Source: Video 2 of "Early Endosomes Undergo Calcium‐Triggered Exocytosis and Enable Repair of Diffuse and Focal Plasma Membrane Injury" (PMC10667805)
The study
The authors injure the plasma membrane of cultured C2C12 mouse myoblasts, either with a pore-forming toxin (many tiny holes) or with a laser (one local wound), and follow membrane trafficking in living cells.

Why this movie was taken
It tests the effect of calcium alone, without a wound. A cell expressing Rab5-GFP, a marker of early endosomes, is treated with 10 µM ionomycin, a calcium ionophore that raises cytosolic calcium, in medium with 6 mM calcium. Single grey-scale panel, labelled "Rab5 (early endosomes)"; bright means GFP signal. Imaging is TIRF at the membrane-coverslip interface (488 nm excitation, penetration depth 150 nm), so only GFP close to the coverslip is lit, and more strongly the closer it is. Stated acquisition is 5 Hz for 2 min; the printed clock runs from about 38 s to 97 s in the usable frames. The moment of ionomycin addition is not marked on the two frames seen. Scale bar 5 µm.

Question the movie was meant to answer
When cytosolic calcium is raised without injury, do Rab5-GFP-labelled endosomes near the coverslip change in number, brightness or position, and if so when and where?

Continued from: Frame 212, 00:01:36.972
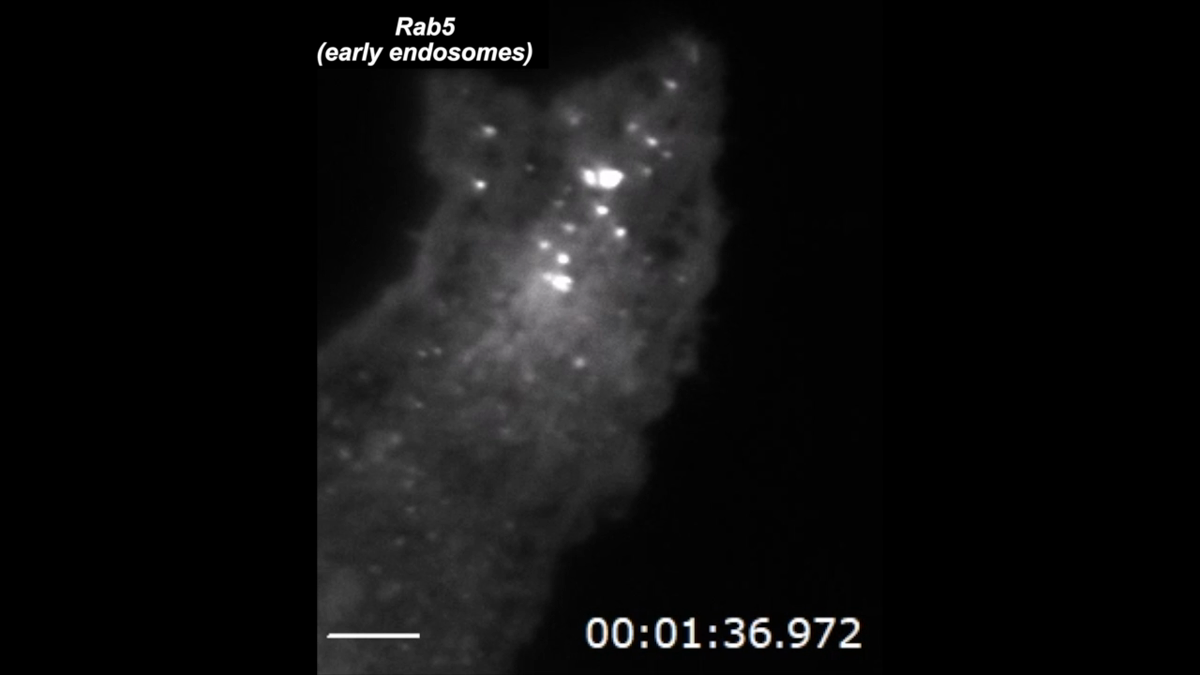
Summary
Early endosomes sort internalised membrane. Active Rab5 on their surface recruits tethers and fusion machinery, so each TIRF spot reports Rab5-positive membrane near the ventral surface. The opening card says "20-seconds post ionomycin addition", so the first frame, at 38 s on the clock, is probably about 20 s into treatment. At first this myoblast holds many scattered endosomes and two large bodies, and changes them singly. From about 53 s it loses scattered endosomes much faster: about 40% of those followed from the start fall below 40% of their starting signal by 68 s, and more than 80% by 97 s. Most fade in place over a few seconds.

From about 56 to 78 s, Rab5 signal also builds locally, first around the upper body and its neighbours, then, mainly after 66 s, at the central body. No bright endosomes stream in from the margins, so deeper endosomes probably descended, although Rab5 recruitment or local membrane settling could contribute. Haze rises in the endosome-poor right margin from about 60 s and peaks near 75 s. Clearance follows, leaving a small core and a notched upper body by 97 s.

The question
Partly answered. Rab5 endosomes near the coverslip fall in number and brightness, fastest at 53–68 s, probably 35–50 s after ionomycin. Bright ones drop from about 85 to 24. Lateral positions change little; changes in depth are inferred. The exception is the transient central build-up. Bleaching may add to the late, general dimming, but it cannot explain local gains or losses within a few seconds.

The companion movie of a focally wounded cell looks alike but faster: its spots fall by nearly half between about 1.5 and 11 s while a bright mass forms at the end away from the wound. The likeness supports a calcium response. In wounded endothelial cells, calcium-dependent disappearance of early endosomes coincided with surface exposure of transferrin receptor, showing exocytosis (PMC10161044). The opening card here also names exocytosis. Rab5-GFP alone does not show it: inward movement or Rab5 release could make the same loss. There are no frames before ionomycin, no calcium readout and no untreated cell, and this is one cell.

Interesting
1. Some endosomes persist for the whole minute, and the lower one in the left lobe even regains signal late, while most others are lost. They may be tethered, or lack what calcium acts on. Persistence is clear; the reason is a guess. Tracking them after actin or microtubule disruption, with a second endosomal marker, would test it.

2. As endosomes vanish, haze rises at the margin, and one endosome in the broader body flares into a spreading cloud at about 76–81 s. This could be Rab5 spreading after fusion with the plasma membrane, or membrane briefly nearing the coverslip. Confidence in the changes is good, in the cause low. A pH-sensitive luminal tag on transferrin receptor, with a plasma-membrane marker, would separate them.

3. The large bodies develop notches, and one nearby endosome gives way to two faint spots at about 84 s. Many "large endosomes" may therefore be docked clusters, and that event may be undocking or fission. I am fairly confident about clustering, but unsure about the split. Unsaturated super-resolution imaging of endogenously tagged Rab5 with a luminal cargo could distinguish them.

